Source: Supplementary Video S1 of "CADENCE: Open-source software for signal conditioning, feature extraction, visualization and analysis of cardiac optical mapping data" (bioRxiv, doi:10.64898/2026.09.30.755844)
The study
The authors present open-source MATLAB software that conditions optical mapping recordings of heart tissue and extracts maps from them, including annotated arrhythmia activity. They try it on rat, rabbit, pig and human preparations.

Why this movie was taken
It demonstrates the arrhythmia annotation. A rat whole heart, immobilised with blebbistatin, was optically mapped at 1 kHz during a ventricular arrhythmia induced by S1-S1 pacing. Single panel: colour is the Hilbert phase of the voltage signal at each pixel, on a cyclic colormap (each colour is a stage of the electrical cycle; no colour key is printed). White lines are wavefronts segmented by the software. White dots are phase singularities it detected: black outline, accepted as rotors (stable rotors are defined as lasting at least 1.5 rotations); gray outline, non-valid (unstable). Black surround is outside the mapped area. Every 5th frame is shown, so 5 ms per movie frame, 230 ms in total, played at 10 fps. No clock, scale bar or anatomical labels are printed; the paper gives a 20 mm field of view for rat.

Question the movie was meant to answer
How do phase, wavefronts and detected singularities move across the heart surface during the arrhythmia, and which singularities persist?

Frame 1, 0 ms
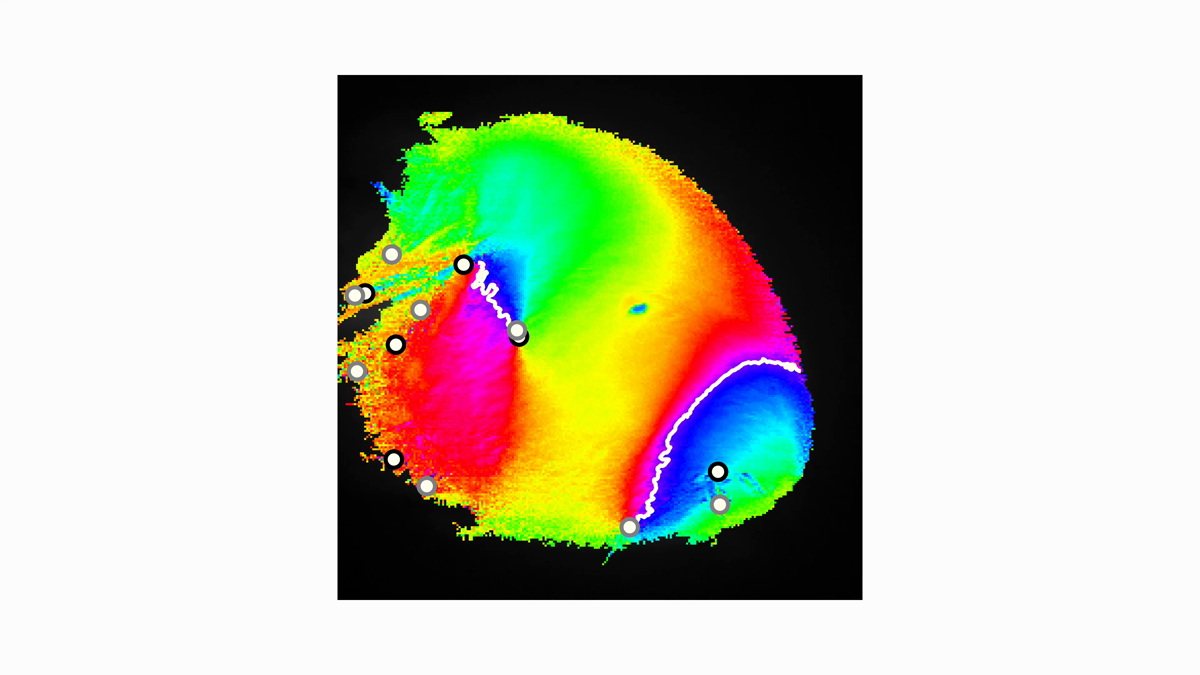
This is the surface of a rat heart, probably mostly ventricle, whose myocytes are coupled through gap junctions. Normally, sodium current fires each cell and depolarises the next, so one wave crosses the muscle and dies out against refractory tissue behind it. Potassium currents then restore excitability. Blebbistatin blocks myosin, so the heart stays electrically active but barely moves. Fast S1-S1 pacing has induced arrhythmia, probably by driving waves into incompletely recovered muscle until they broke. The movie asks whether the broken ends keep re-exciting the tissue.

Re-entry appears likely already. Every stage of the electrical cycle converges on a point in the mid-surface, where an accepted singularity sits with a non-valid one almost on top of it. A short wavefront runs from there to another accepted singularity near the ragged margin, so both its ends may be pivots, possibly turning in opposite senses. A second, longer front arcs across the opposite end of the heart, so different regions are activating at once rather than in one orderly sweep. One frame cannot show rotation direction or whether this front belongs to the same circuit. Many singularities along the ragged margin lie in patchy phase, where weak signal could create false ones, even among those accepted.

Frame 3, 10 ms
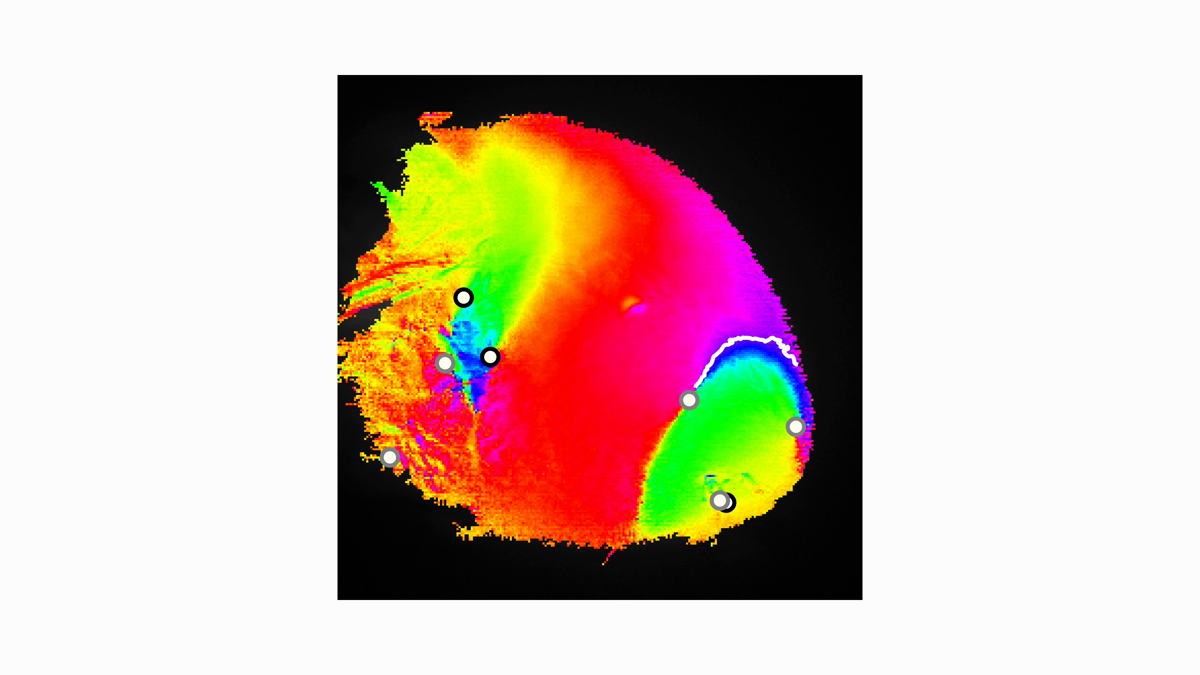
Two waves are now meeting tissue in different states of recovery. The muscle between them moves from mid-cycle toward the end of its cycle, so it is probably regaining excitability. The long front keeps advancing slowly along one flank but disappears along the other, where activated and not-yet-reactivated muscle now meet at a sharp boundary. This looks like conduction block, probably because sodium channels ahead had not recovered enough. The non-valid singularity at the front's end is probably not new: until 5 ms a similar one marked that end at the lower margin, with phase winding the same way. By 10 ms it lies about 5 mm inward along the boundary. The wave may therefore be losing its lower end to a lengthening line of block, rather than breaking for the first time.

The short front first swings counterclockwise around the mid-surface singularity, then loses its segmented line as the newly activated muscle narrows to a wedge. Its two end singularities draw closer, so this pair may be heading for mutual annihilation. Patchy phase ahead suggests either faltering conduction or weak signal. Most earlier margin singularities have vanished, supporting the view that they were unreliable.

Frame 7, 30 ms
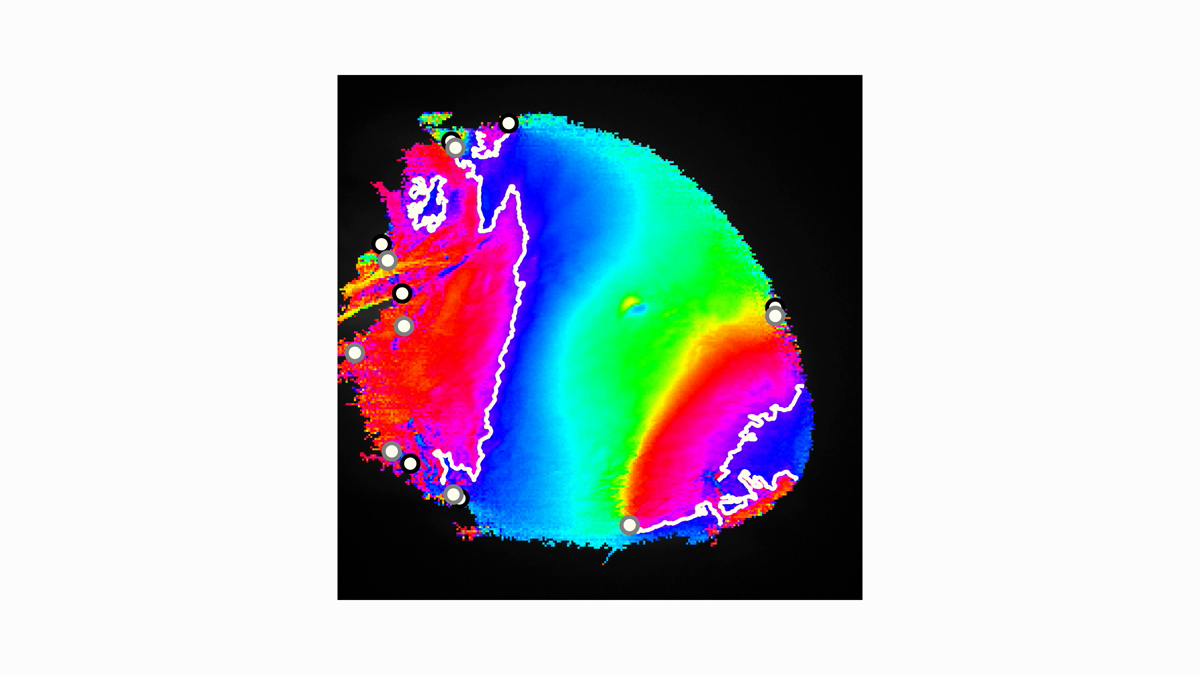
The blocked wave is now a re-entrant circuit, completing most of one turn. Its front heads away from the lower lobe, then pivots counterclockwise around its blocked end and sweeps across the mid-surface, which had time to recover. The block boundary shields the lobe, so its myocytes recover through the late stages of their cycle. By 30 ms, excitation re-enters them from the lower and outer margins. The outer entry suggests a second, clockwise arm, possibly a figure-of-eight, though edge singularities are weak evidence.

The pivot persists, drifting about 1 mm or less per 5 ms until 25 ms. It then shifts about 4.6 mm along the block boundary to the lower margin within 5 ms, faster than the front itself, so the mark is probably following a line of block rather than a small fixed core. In other hearts and models, detected singularities jump along such lines while the line persists (PMC8494009). It remains non-valid, as expected for less than 1.5 turns.

On the opposite side, the earlier pair has disappeared by 15 ms, consistent with annihilation. The new front slows as it reaches that recently activated muscle, probably because its sodium channels are still recovering. New singularities there again follow patchy phase.

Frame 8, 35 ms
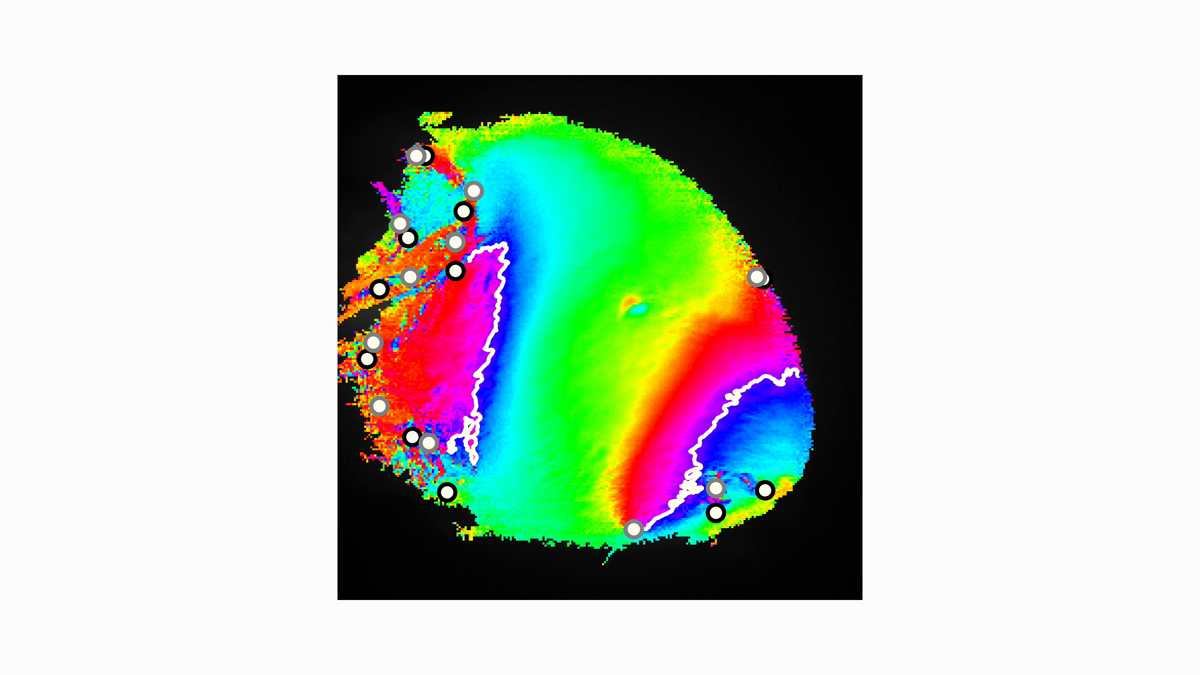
The circuit is now recruiting the lobe as a single wave. The separate entries from the lower and outer margins have merged into one front, which pushes inward through muscle that had reached the end of its cycle. Ahead of it, the mid-surface is still passing through its middle stages and probably repolarising, so whether the circuit continues depends on those myocytes recovering before the front arrives. The non-valid pivot barely shifts and now sits almost at the lower margin. With both ends of the front near tissue edges, the second, clockwise arm remains unproven.

The opposite arm crawls, covering well under 1 mm in 5 ms along most of its length, several-fold slower than typical rat ventricular conduction. That fits partly recovered sodium channels. Beside it, the upper patch activates almost together, from an enclosed island: possibly breakthrough from deeper muscle, or a separate structure. Accepted and non-valid singularities line its sharp edges, more consistent with phase discontinuity than rotors.

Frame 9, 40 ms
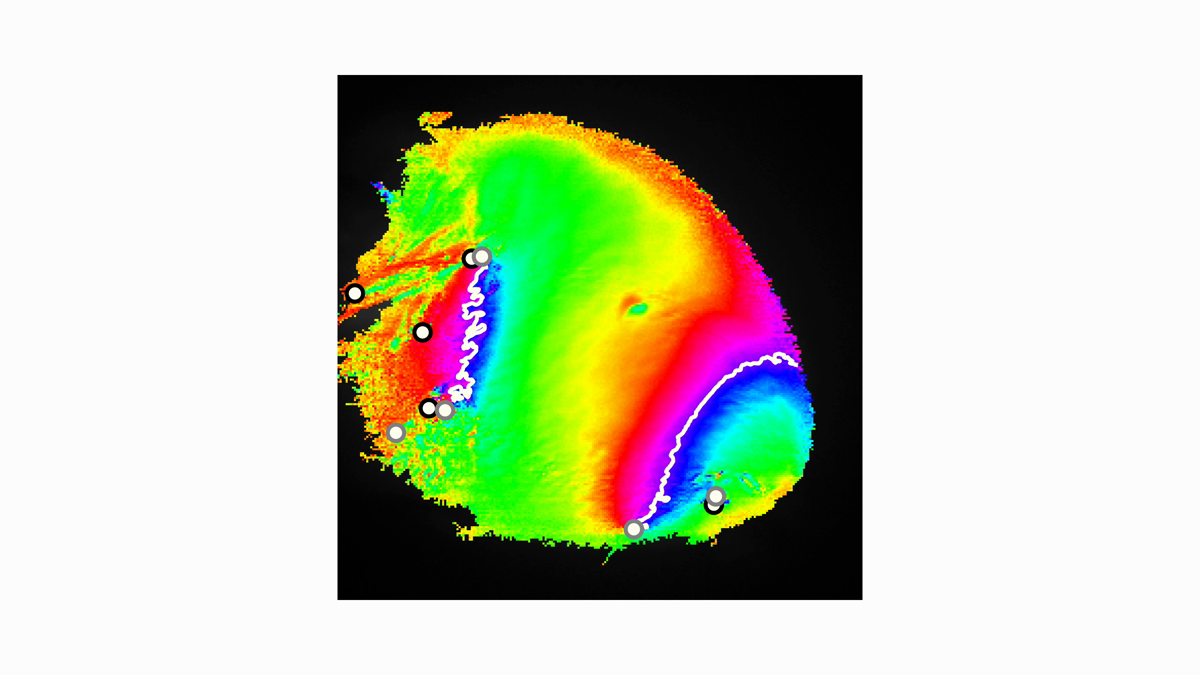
The re-entrant wave is surviving because muscle ahead is recovering before it arrives. The front leaving the lobe becomes smoother and pushes toward the mid-surface, but covers only about 1 mm or less, while the late-cycle zone ahead widens, especially along the outer margin. Potassium currents are probably repolarising these myocytes and freeing their sodium channels, though phase alone cannot show excitability. In the lobe's core, cells already move to mid-cycle. The non-valid pivot hardly moves at the lower margin, consistent with anchoring at an edge or line of block.

The opposite arm is running out of tissue. Its front creeps toward the ragged margin and shortens from both ends. Beyond it, some muscle stays late-cycle or even slips back a stage instead of activating, suggesting faltering conduction or weak signal.

The upper patch now matches its neighbours in phase, and its edge singularities vanish, accepted ones included, supporting phase discontinuity rather than rotors.

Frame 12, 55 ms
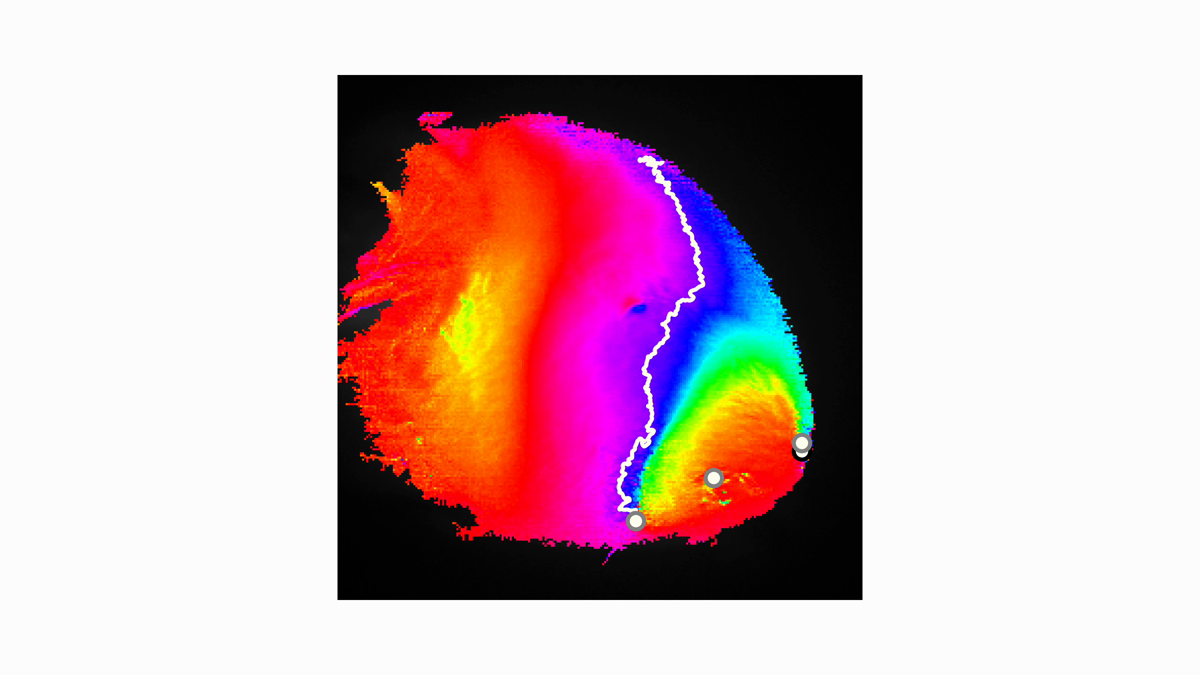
The re-entrant wave is now the only clear segmented front, and it swings counterclockwise like a hinged arm. Its lower end barely moves beside the persistent pivot, which stays non-valid apart from an accepted mark overlapping it at 45 ms. Its outer end sweeps up the margin, about 8 to 10 mm in 15 ms. Those marginal myocytes were already late-cycle, so they had probably recovered sodium channels and fired readily; near-simultaneous arrival from deeper muscle could also contribute. Near the pivot, strong curvature or incomplete recovery probably slows conduction.

The opposite arm dies out. Its front is gone by 45 ms, and by 55 ms muscle ahead has become late-cycle without visibly activating, while the last-excited patch lags behind. All singularities there disappear.

Behind the front, the lobe reaches late-cycle and joins late-cycle muscle along the lower margin, so a return path may be opening. Accepted and non-valid singularities appear at the lobe's outer edge, but a second pivot remains unproven.

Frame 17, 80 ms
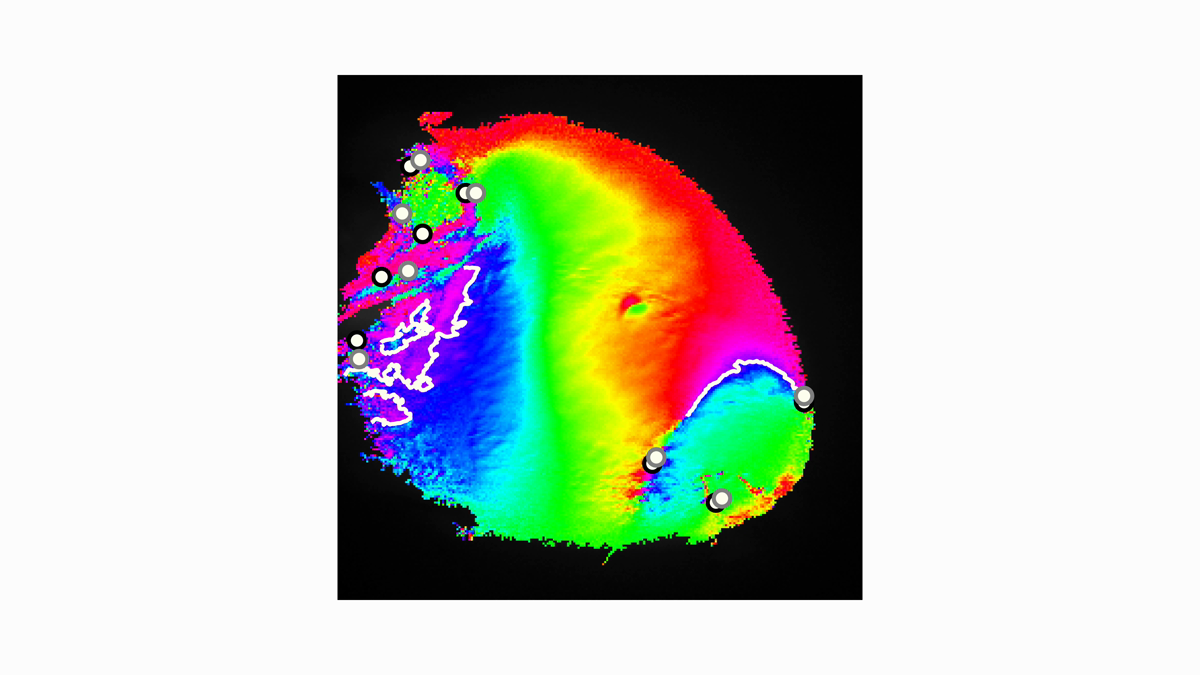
The circuit completes another turn, so re-entry is now sustaining itself. One part of the wave slips between the pivot and the lower margin at 60 to 65 ms and re-excites the lobe, whose myocytes had probably recovered. By 75 ms most of the lobe has fired, and by 80 ms a curved front leaves it toward the late-cycle outer margin. This repeats the 35 to 40 ms pattern about 40 ms later, near 25 turns per second. The outer lobe also fires early again, so a hidden or deeper route recurs.

The pivot spreads into several singularities along the block line, then shifts about 2 to 3 mm inward. Some are now accepted, plausible after roughly 1.5 turns, though the core still looks elongated.

The wave's other part crosses toward the ragged margin, slowing by about half after 60 ms, probably in less recovered muscle, and fragments there. The upper patch again fires as an island ahead of it, and the surrounding singularities remain doubtful.

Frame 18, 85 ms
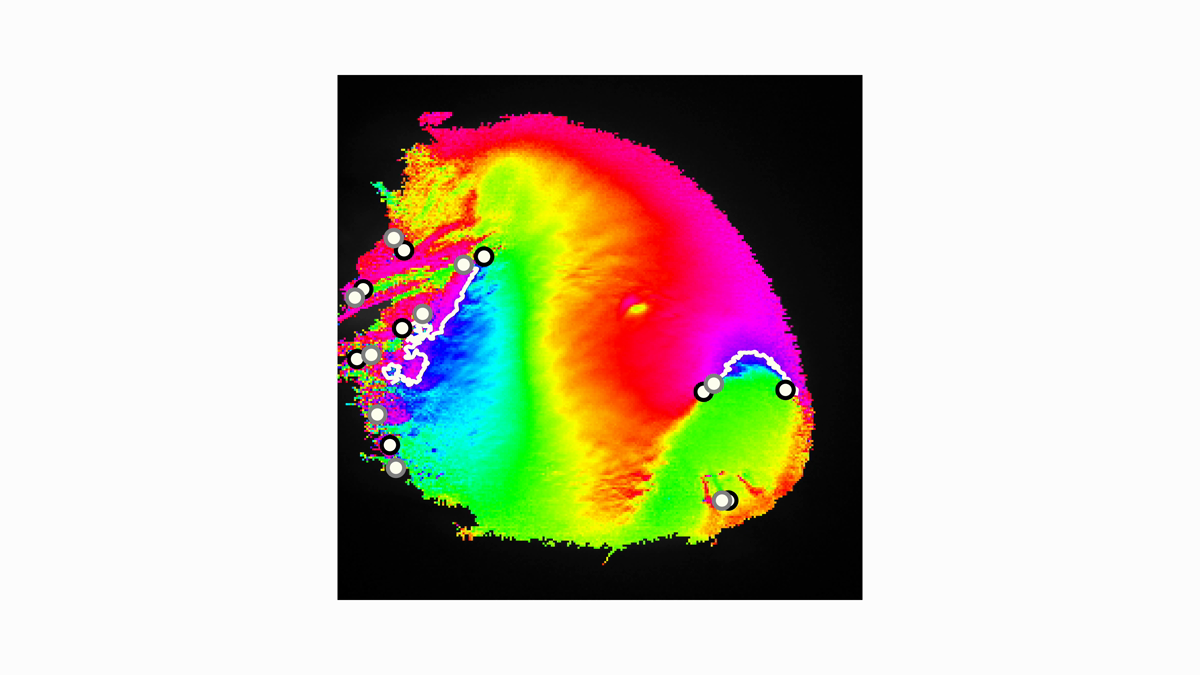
The re-entrant wave is being squeezed into a narrow gap, and conduction block extends along the lobe's inner side. The front leaving the lobe shortens at both ends, from about 4.5 to 2.5 mm, and its crest advances only about 0.4 mm. Along its inner flank, lobe myocytes move on to mid-cycle while their neighbours across the boundary stay late-cycle without firing, probably because their sodium channels are still recovering. The pivot shifts about 3 mm inward along this line, faster than the front itself, so the point of block is probably lengthening rather than a fixed core travelling.

An accepted singularity now lies just inside the outer margin, with a full cycle of phases around it. This strengthens the case for a clockwise partner and a figure-of-eight, though it is still close to the edge.

The opposite arm keeps stalling and losing front near the ragged margin. The upper patch moves past mid-cycle, and its border singularities largely vanish again.

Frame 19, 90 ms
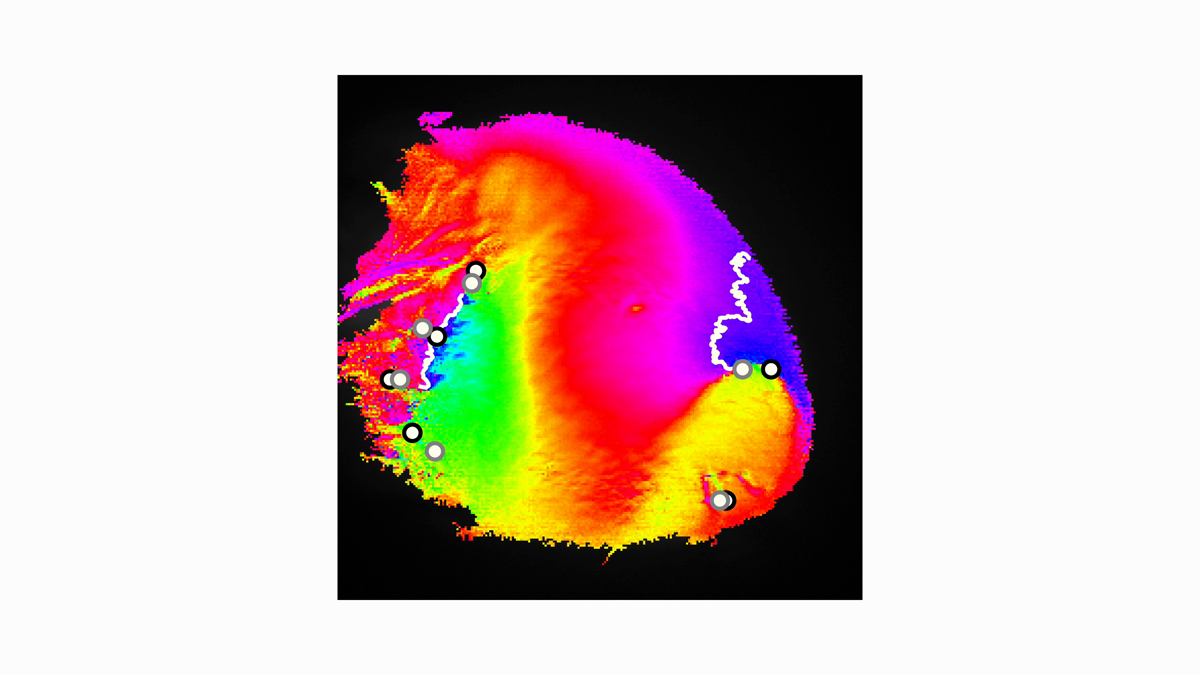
The re-entrant wave gets through the narrow gap and opens out along the outer margin, so it survives despite block on the lobe's inner side. Within 5 ms the segmented front reaches about 4 to 5 mm farther up the margin. Phase there changes gradually and the line is ragged, so this muscle is probably activating almost together, perhaps helped by excitation from deeper layers, rather than by fast surface conduction alone.

The gap's two singularities close from about 3 mm to 1 mm apart: the inner one, non-valid, and the accepted outer one. Lobe myocytes between and behind them move past activation beside unfired neighbours, so block probably lengthens from both ends. The pair still fits a figure-of-eight, but may soon annihilate.

The mid-surface advances into late cycle, probably reopening the circuit's path. The opposite front stalls and shortens as muscle behind it moves on and muscle beyond stays unfired, consistent with conduction failure there.

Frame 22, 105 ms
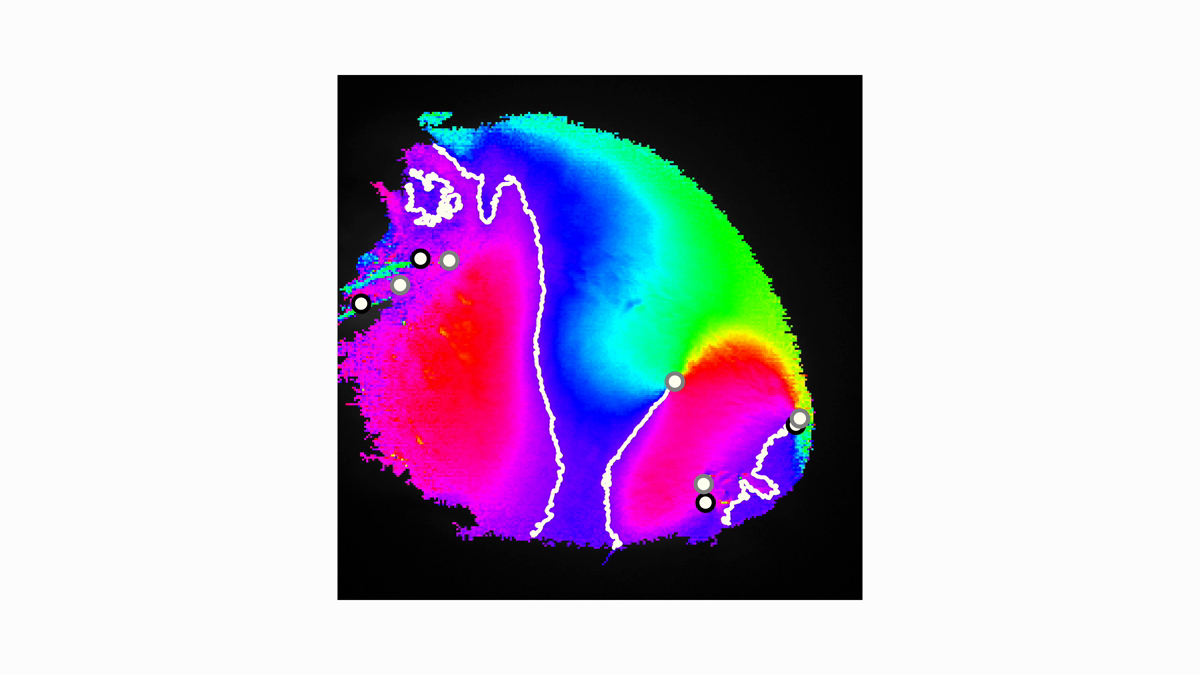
The re-entrant wave completes a third pass, turning counterclockwise around the inner pivot. Its front spreads from the outer margin across the late-cycle mid-surface at about 0.45 m/s, a plausible rat ventricular speed, so sodium channels there have probably recovered well. By 105 ms it reaches the lower margin and splits: one arm heads for the ragged margin, the other back into the lobe, about 40 ms after the last such entry.

My suggestion that the two pivots might annihilate was wrong: they separate from about 1 to 5 mm. A thin strip of muscle beyond the outer pivot activates, then a front enters the lobe from its outer side. This now favours a clockwise partner and figure-of-eight, though edge signal or deeper excitation could contribute. The lobe itself has become late-cycle and probably excitable. The inner pivot remains non-valid, perhaps because its drift interrupts tracking.

Near the ragged margin, the old front dies by 95 ms. Recently fired muscle moves on to late cycle, but some muscle beyond it slips back to an earlier stage without completing a cycle, so it probably never fired fully. Both may now be ready for the new arm.

